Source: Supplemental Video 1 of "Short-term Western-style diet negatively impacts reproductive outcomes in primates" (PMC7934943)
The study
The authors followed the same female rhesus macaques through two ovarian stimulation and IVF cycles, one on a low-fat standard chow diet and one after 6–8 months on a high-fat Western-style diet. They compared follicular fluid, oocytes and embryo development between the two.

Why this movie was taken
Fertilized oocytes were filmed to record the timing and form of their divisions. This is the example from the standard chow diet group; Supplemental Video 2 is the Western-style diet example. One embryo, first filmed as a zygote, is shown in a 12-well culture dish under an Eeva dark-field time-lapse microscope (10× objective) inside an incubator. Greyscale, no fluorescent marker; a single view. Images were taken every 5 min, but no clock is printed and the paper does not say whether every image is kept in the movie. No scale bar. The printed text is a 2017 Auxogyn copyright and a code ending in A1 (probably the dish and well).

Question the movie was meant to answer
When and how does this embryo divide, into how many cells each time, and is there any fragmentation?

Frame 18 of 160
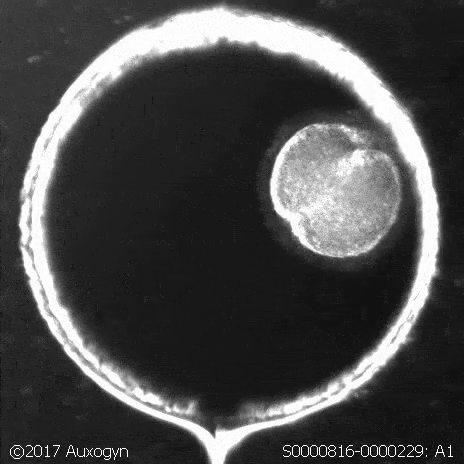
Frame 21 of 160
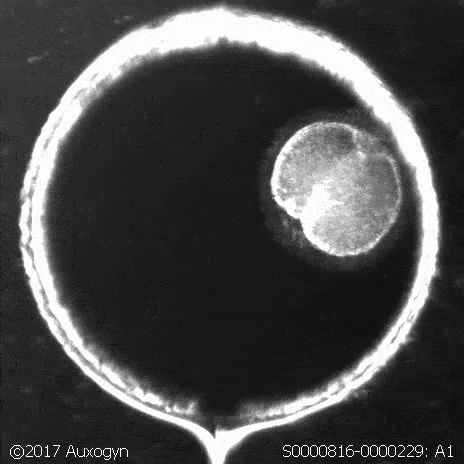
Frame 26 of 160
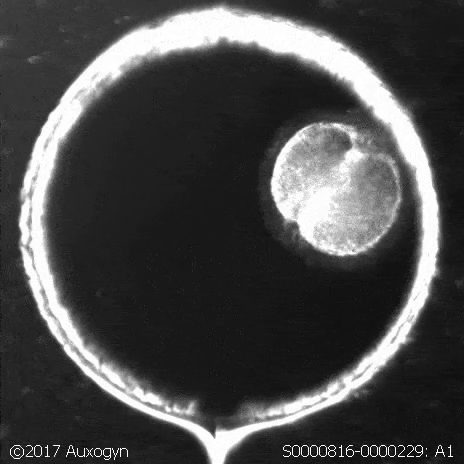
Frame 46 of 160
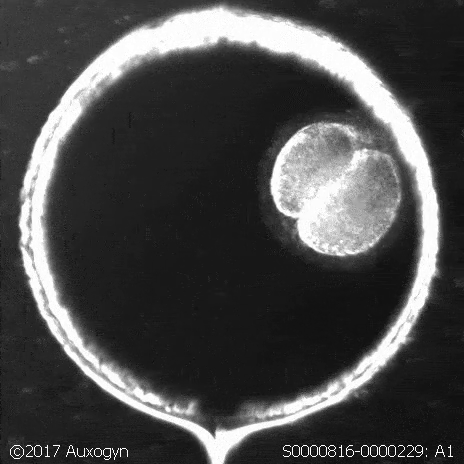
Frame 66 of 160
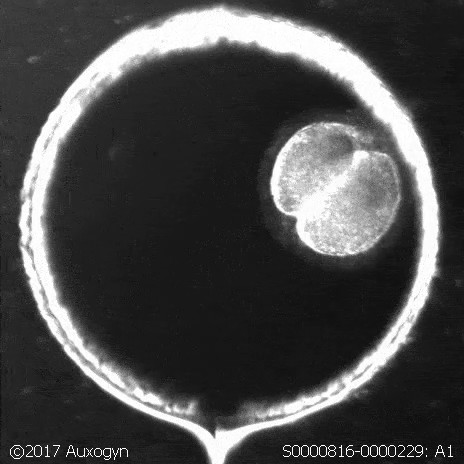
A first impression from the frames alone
Each of the three divisions places organelle-poor zones on either side of a strongly scattering furrow band. Frames show: in the first division, weakly scattering areas appear in both daughters beside the first cleft (frames 21-23), with a bright band between them. When the well-wall daughter divides, one zone appears beside the well wall (128-129) and another beside the later first-division cleft (from 129), with granular cytoplasm and the new furrow between. When the sister divides, a lens appears beside the later cleft and the dark patch by the old first cleft becomes compact, with a bright band at the notch between them (140-141). The notes treat these zones one at a time. Inference: organelles may be swept from the polar regions toward the midplane at anaphase or telophase, perhaps by asters or cortical flow, so paired clearing could be a label-free sign of spindle axis and anaphase onset. Overlapping lobes of different thickness could produce part of the pattern.

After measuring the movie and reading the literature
Dark and bright patches beside dividing embryo cells
In one monkey embryo, brightness is rearranged at all three divisions, but dim zones on both sides of a bright furrow band lie along the expected axis in only the first, and nothing in the film shows whether moving organelles or changing cell shape causes it.

The claim was that all three divisions place organelle-poor zones on both sides of a bright furrow band. Measured along the perpendicular to each furrow, that holds in 1 of 3 divisions, the first. In the second, neither flank darkens appreciably; in the third, one flank could not be measured and the other brightened. Furrow ends were read by eye, and this is one embryo.

Brightness is rearranged in all 3 divisions. Quiet intervals give change maps with a spread of 6-8 levels, divisions 20-36, with little change in the mean. No repeated frames or background shift explains this.

In the first division the two patches dim as the furrow deepens at frames 15-16, after its notch is visible, so neither patch warns of anaphase. Both flanks dim along the axis, and this is the only one of six angles where they do, but the effect is strongest in the upper-right half. The bright band lasts until frames 98-108.

Persistence is mixed. Of six zones, three stay dim and three regain about 40-55% of their loss. The second division's strong zone began saturated on the old interface and rebrightened when the neighbouring cell divided.

Two optical explanations were tested and neither suffices. Wall shading fails: dark area lies mostly on the wall side in the first division, but mostly on the far side in the second and in Video 2. A simple thickness model misfits both first-division patches. What remains likeliest (about 50%) is changed cell outlines and newly apposed surfaces, which is inference.

The chief rival (about 35%) is organelle gathering in the first division. In mouse zygotes, mitochondria surround the spindle and the furrow divides their ring; this accumulation is limited to the first cleavage, which agrees with 1 of 3 here. Against it, mouse mitochondria disperse afterwards, whereas the left patch does not recover, and its fine texture did not fall. The proposed aster sweep is weaker still: frog asters carry organelles outwards.

Video 2 is a 1:4 division with dark lobes and a bright patch, so it cannot test a paired axis. The paper's text, Figure 5 and supplement do not describe the pattern; Figure 5B shows this embryo with furrows marked.

Seen: brightness redistribution with furrowing, paired in one division. Untested: organelles, asters, spindle position. Imaging mitochondria and tubulin in three dimensions, in several bipolar embryos, is the missing test.

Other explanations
(1) Organelles gathered towards the furrow in the first division only, as known in mouse (about 35%). FOR: D1 paired along the axis, best of 6 angles; abrupt onset; near-constant total brightness; excess over thickness; absence in D2 and D3 agrees with mouse, where spindle accumulation was limited to the first cleavage. AGAINST: mainly one half of D1, left patch does not recover whereas mouse mitochondria disperse in the 2-cell stage, texture does not fall on the left. n = 1 division.
(2) Aster sweep in every division, usable as a label-free mark of spindle axis and anaphase onset (about 5%). AGAINST: paired in 1 of 3; no fall before the visible notch; frog asters carry organelles outwards.
(3) Lighting or shading by the well wall (about 5% as main cause). I proposed this first and the test went against it: the wall-facing half holds 0.83 of darkened area in D1 but 0.13 in D2, 0.58 in D3, and 0.13 (late 0.01) in Video 2. Rims are brighter away from the wall in both movies, so lighting may add in D1 only.
(4) Interphase nucleus as the right dark spot, or focus and splice faults (together about 5%): nucleus tracking inconclusive; null maps and background argue against faults.

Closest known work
PMC12339001 (opened at passages), nearest: in mouse zygotes mitochondria surround the spindle and the furrow constricts that ring at anaphase-telophase; accumulation was not seen in 2- and 4-cell spindles. Same: first-division brightening at the furrow with dimmer flanks. Different: labelled mitochondria in mouse, dispersing in interphase. Left as new: only an unlabelled, dark-field macaque example, one division, with organelles not identified.
PMC7759381 (opened at passages): frog organelles move outwards with asters, against the sweep.
PMC6521525 (opened at passages): blastomere movement and shape change after first division in human embryos; supports shape change as ordinary, no paired zones in the passages read.
PMC8620661 (not opened): cytoplasmic halo at fertilisation, another stage.
Searches showed no paired dark-field clearing at cleavage, in open papers' titles and abstracts only.

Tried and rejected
Wall shading as main cause: rejected, dark area is wall-side in D1 but mostly far-side in D2 and Video 2. Thickness alone: rejected quantitatively. Clearing before furrowing: none. My earlier statement that nothing recovers: withdrawn, 3 of 6 zones partly recover. My earlier statement that D1 clearing is not axial: narrowed, a mid-axis strip does darken on both flanks. My earlier by-eye match of D2 zones to the axis: not upheld by the measured strip. Nucleus tracking and granularity: inconclusive. Not possible here: 3D organelle and spindle imaging, or a second bipolar embryo.

